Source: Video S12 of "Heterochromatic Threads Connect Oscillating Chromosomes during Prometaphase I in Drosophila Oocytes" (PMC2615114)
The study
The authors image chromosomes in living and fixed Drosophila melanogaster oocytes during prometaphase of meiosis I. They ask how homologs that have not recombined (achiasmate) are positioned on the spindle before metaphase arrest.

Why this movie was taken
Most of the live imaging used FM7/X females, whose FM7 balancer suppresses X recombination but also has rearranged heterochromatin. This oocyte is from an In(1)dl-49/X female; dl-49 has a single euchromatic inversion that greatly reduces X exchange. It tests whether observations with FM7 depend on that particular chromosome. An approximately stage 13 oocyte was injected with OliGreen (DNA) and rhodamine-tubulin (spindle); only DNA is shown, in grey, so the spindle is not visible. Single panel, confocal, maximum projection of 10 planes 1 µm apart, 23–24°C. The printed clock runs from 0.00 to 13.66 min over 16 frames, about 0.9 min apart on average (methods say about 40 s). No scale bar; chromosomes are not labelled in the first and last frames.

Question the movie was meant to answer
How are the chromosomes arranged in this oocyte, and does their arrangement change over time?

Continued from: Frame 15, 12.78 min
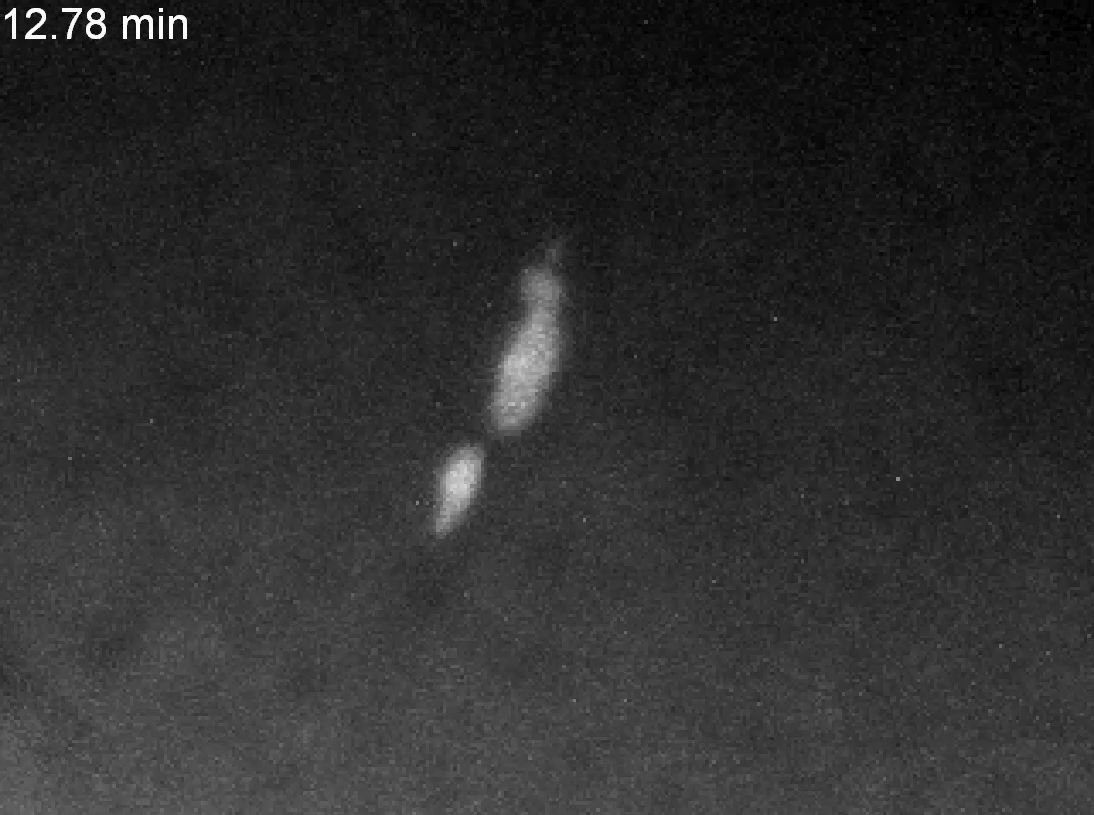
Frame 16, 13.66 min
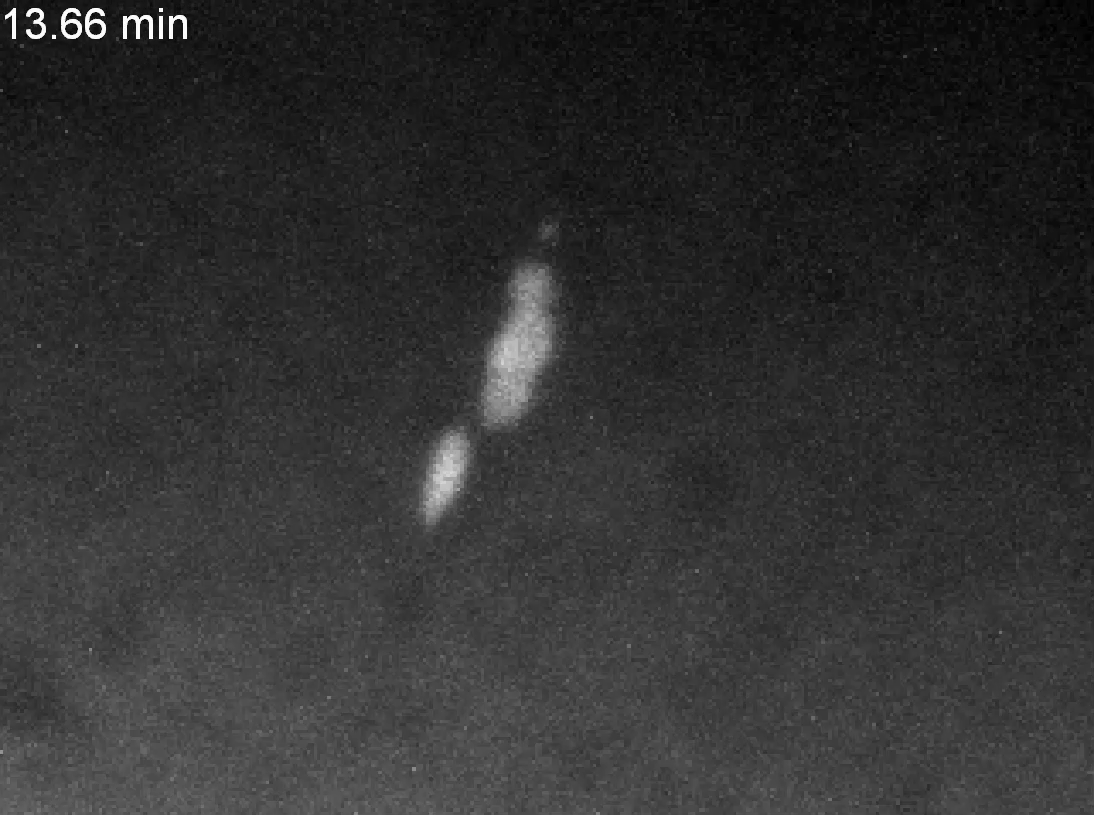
The probable X pair holds its place beside the autosomes while the faint material at the opposite end becomes a separate dot again. A clear gap now lies between this dot and the knob, which argues against the continuous trailing arm I considered at 12.78 min. The dot still holds about 1% of the OliGreen signal, so a fourth chromosome is again the better guess, although a DNA thread too thin to detect could still link it to the mass. The whole array shifts slightly, and both spindle poles shift with it in the tubulin view of this oocyte, so that displacement is not chromosome movement along the spindle. The dot moves further toward its pole than this shared shift.

The pair becomes slightly longer and more evenly tapered, probably as its two chromosomes realign or roll, but they do not visibly part. The knob's neck broadens further, so its earlier outward tug has relaxed.

The movie thus ends with an unsettled, prometaphase-like arrangement: one outlying chromosome apparently changed sides and joined another, and the pair then moved out and back together. If the X assignment is right, such mobility does not require FM7's rearranged heterochromatin. Opposite-pole co-orientation was never demonstrated here.

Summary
In this acentrosomal meiosis I spindle, chiasmata normally place bivalents under tension. Homologs without crossovers rely on other ties, and their positions probably reflect kinetochore pull toward the poles against Nod's push away from them. At 0.00 min a lobe and a separate compact body flank the main mass, which is probably the chiasmate autosomes. Both draw inward by 1.76 min. A chromosome moves along the mass's flank by 2.64–3.51 min, stretches away at 4.39 and nearly touches the compact body by 5.27. It was probably part of the lobe: the shift along one flank is continuous, but a narrow end stays behind and the lobe held more DNA than the body that left. The two bodies each hold about an eighth to a seventh of the OliGreen signal, as an X should, and are probably the X homologs. They overlap by 7.03 min and move as one from 8.79. They shift poleward until 9.67, return by 11.02 and then hold a narrow gap. A knob at the opposite end is transiently drawn outward around 11.02. Meanwhile the spindle, seen in the tubulin view of the same oocyte, shortens by roughly a fifth to a quarter, although tilting may contribute. Spindle forces remain inferred.

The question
The movie largely answers it. The arrangement clearly changes: bodies lie on both sides of the main mass at 0.00 min, a chromosome bulges from its flank at 3.51, and two bodies share one side by 5.27. The tubulin view shows that the bulging chromosome passes the spindle's midpoint at about 3.5–4.4 min. The two form one unit by 8.79 min and remain outside the mass at 13.66. The unit's excursion and return (7.91–11.02 min) show that it moves both ways, although one cycle does not establish regular oscillation. If these are the X homologs, this mobility does not depend on FM7. This fits later work describing achiasmate homologs that separate and rejoin while linked by chromatin threads, before congressing to a single mass (PMC4321026). DNA content supports the identities but does not prove them, and without kinetochores co-orientation cannot be judged. One oocyte cannot show how common this is.

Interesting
1. The two outlying bodies join each other but not the adjacent autosomes (5.27–13.66 min). This could reflect selective heterochromatic pairing or threads, or merely pulling toward a shared pole. I am confident of the joint movement but not its cause. Live X- and fourth-specific labels, with deletions of the pairing heterochromatin, would test this.

2. The faint material beyond the mass's far end alternates between a streak (8.79, 11.02 min) and a separate dot (9.67, 13.66 min), and holds about 1% of the DNA signal throughout. That suits one fourth chromosome, perhaps on a DNA thread that is stretched and slackened. Its presence is clear; a thread is speculative. Fourth-chromosome satellite FISH with high-resolution DNA imaging would distinguish these.

3. The terminal knob is drawn out on a neck at 11.02 min, and the neck is broad again at 13.66. An attached chromosome or arm, probably autosomal, may be yielding elastically to a poleward tug. The shape change is clear, the force a guess. Imaging tagged centromeres and microtubules together, then severing microtubules by laser, would test it.

